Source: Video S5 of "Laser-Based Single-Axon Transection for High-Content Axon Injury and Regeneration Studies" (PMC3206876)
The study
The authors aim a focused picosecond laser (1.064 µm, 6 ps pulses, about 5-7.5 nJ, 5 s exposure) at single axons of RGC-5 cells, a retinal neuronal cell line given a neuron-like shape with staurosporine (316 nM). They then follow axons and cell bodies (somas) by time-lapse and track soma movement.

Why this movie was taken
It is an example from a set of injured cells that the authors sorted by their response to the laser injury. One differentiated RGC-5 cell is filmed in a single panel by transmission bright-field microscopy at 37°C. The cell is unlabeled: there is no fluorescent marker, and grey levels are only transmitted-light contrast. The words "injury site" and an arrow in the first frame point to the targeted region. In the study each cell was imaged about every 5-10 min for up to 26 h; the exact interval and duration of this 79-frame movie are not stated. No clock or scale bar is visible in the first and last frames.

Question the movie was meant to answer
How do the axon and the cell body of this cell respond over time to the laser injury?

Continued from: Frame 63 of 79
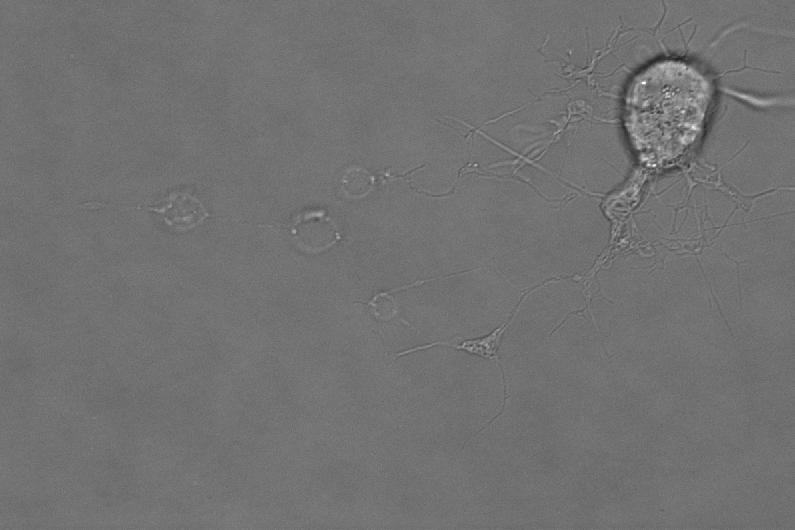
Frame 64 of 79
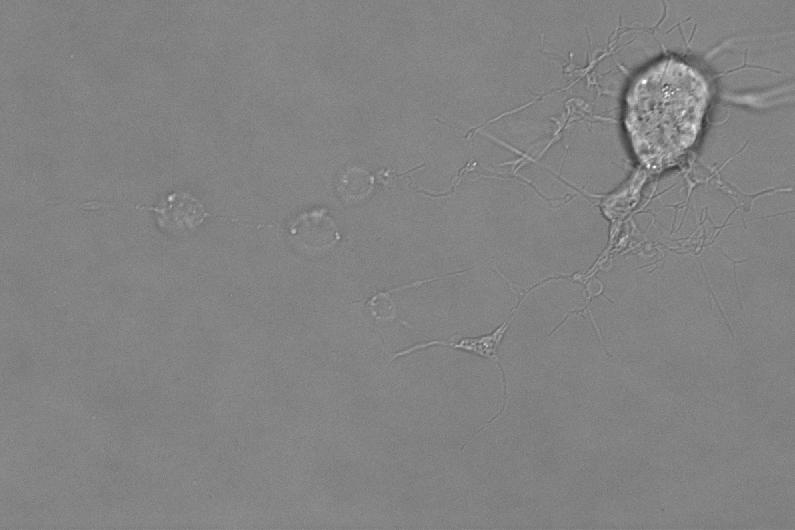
The second process stays connected, but its membrane is being remodelled locally. A pale, thin-walled round body appears beside the trunk's outer branch point, where there was only a flattened, granular branch, and fainter curved outlines lie beside the neck and the soma's far flank. These are probably small blebs or fluid-filled blisters, formed where membrane detaches from a weakened cortex; looped, spreading membrane is an alternative. If they are blebs, the earlier notes' lack of blebbing no longer holds at the processes, though the soma keeps a sharp edge and its granules, so this is not evidence of lysis.

The neck's coarse loops smooth out and the trunk beyond it narrows, which fits tension drawing folded membrane straight. The distal swelling stays triangular and the long straight process toward the injury persists, so both remain anchored. The soma narrows slightly without clear travel. The blurred process at its far flank now shows two strands, its origin still unclear. The large axonal remnants look rounder and more granular, but focus may contribute.

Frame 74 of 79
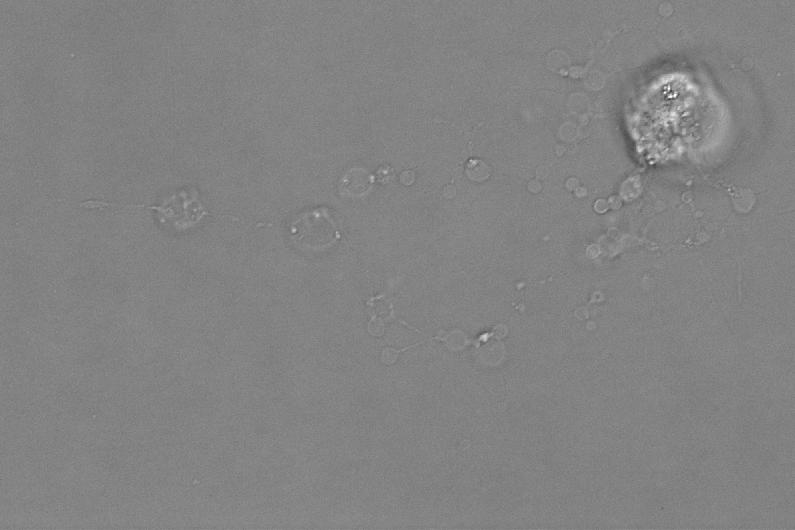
The cell is now probably dying, in a collapse that sweeps through all its parts within about three frames. The second process's distal swelling goes first: it loses its taut triangle and balloons into pale round bodies around a granule cluster, and its strand to the trunk breaks into dots, while the soma briefly broadens. In the next frame a smooth, organelle-poor bleb starts to bulge from the soma's far flank and the stump's old bulb swells into a pale body, while the proximal trunk still holds together. Only then do the trunk and the fine fibre web bead and break into clear spheres, leaving the neck as an isolated-looking oval, as the soma's granular contents condense to one side. So the most distant outpost leads by a step, but the soma fails before its own trunk does. This resembles the severed axon's earlier breakdown, so cytoskeletal collapse and osmotic swelling are probably shared, now cell-wide.

After this fast phase the soma's bright granules barely rearrange, suggesting that active transport and contractility have largely stopped. The pale blisters in my last note were therefore probably early signs of this collapse, and the renewed protrusion was not lasting recovery.

Delayed injury effects or imaging stress could be responsible. Staurosporine is less likely alone: it kills many cell types, but at this dose it caused no significant apoptosis in RGC-5 cells within a day (PMC4684327). Without a viability marker, apoptosis and necrosis cannot be separated.

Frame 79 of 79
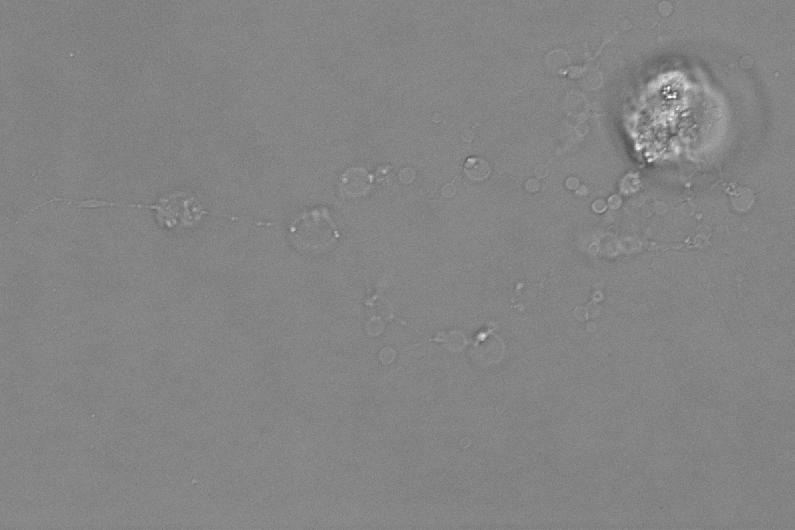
The cell has stopped responding, and what remains is mostly passive decay. The soma keeps its position, its bright granule cluster stays put and the large bleb persists without retracting. In living cells, blebs are usually pulled back in within 1-2 minutes as an actomyosin cortex re-forms inside them (PMC4632591), so that machinery has probably failed here, which strengthens the case for death over temporary blebbing.

The neck's oval shrinks gradually into a rougher, granular ball, probably as a pinched-off cytoplasmic fragment condenses, and its link to the soma becomes hard to see. The web's clear spheres largely hold their places while some fine links fade, partly through focus. In the severed axon's farthest large remnant, bright granules change place between frames, which could be Brownian motion in dilute cytoplasm rather than transport.

Overall, the axon degenerated early without visible regrowth, while the soma rounded up, moved away, then came part of the way back, and remodelled long before it collapsed. This one cell cannot show that the laser injury caused that late death.

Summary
This RGC-5 cell behaves as one mechanical unit, in which actomyosin tension is probably balanced by adhesion along its processes. Times are frame numbers, because the movie shows no clock. At frame 1 the axon is continuous and the soma is spread. By frame 7 the distal axon has broken into pale, swollen bodies, probably through cytoskeletal collapse, while the soma keeps a tapered stump. From frames 7 to 40 the soma rounds into a teardrop and moves away from the injury, with little change in its outline area. The stump thins, leaves its adherent tip behind as a bulb, and disappears into the neck by frame 38. Between frames 40 and 63 the cell still remodels: its second process thins, seems to separate near frame 49, then re-extends by frame 56. The soma keeps moving away until frame 57, then turns back as the neck shortens and new protrusions appear (frames 58 to 63). Pale blisters appear at frame 64. In frames 65 to 67 the whole cell collapses: the remaining processes break into spheres and the soma gains a large bleb, which persists to frame 79. The cell has probably died.

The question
The movie answers the question partly. The axon's response is clear: the distal part fragments by frame 7, its remnants persist to frame 79, and the stump retracts by frame 38 without visible regrowth along the old axon. The soma's response is also clear: it rounds and shifts away from the injury up to frame 57, gives back about a third of the distance gained since frame 7 by frame 63, and collapses at frames 65 to 67. Cause and timing are less certain. The laser exposure is not seen, the jumps at frames 6 and 7 hide the first events, and the frame interval is unknown. In three sister movies with clocks, the first live image is labelled 0 min and the next comes about 20 min later; if that holds here, the distal axon broke down within about 20 min. In the four sister movies, the followed cells still have intact, unburst somas at the end, after 14 to 28 h by their clocks, so late death is not the usual outcome of this protocol. With no uninjured cell for comparison, neither soma movement nor late death can be firmly assigned to the injury.

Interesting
1. The second process, which was not targeted, loses much of its web by frame 7, seems to detach at frame 49 and re-extends along its old path by frame 56. A thin membrane tube may survive and refill. The re-extension is clear, but the mechanism is a guess. Membrane and microtubule labels, with photobleaching across the gap, would test continuity.

2. The soma moves away while the stump's tip stays put (frames 17 to 33), and returns partway when the second process's neck shortens (frames 58 to 63). Its position may therefore follow the balance of pull among its remaining anchors. I am moderately confident. Traction force microscopy, a myosin inhibitor such as blebbistatin, and sham-irradiated cells would test this.

3. In the late collapse, the second process's distal swelling balloons at frame 65, the soma blebs at frame 66, and the proximal trunk and web break up at frame 67. The pale spheres resemble the severed axon's remnants. A shared calcium- and calpain-driven breakdown is possible, but my confidence is low. Calcium imaging, calpain inhibitors, and annexin V with propidium iodide would help, alongside uninjured staurosporine-treated controls.

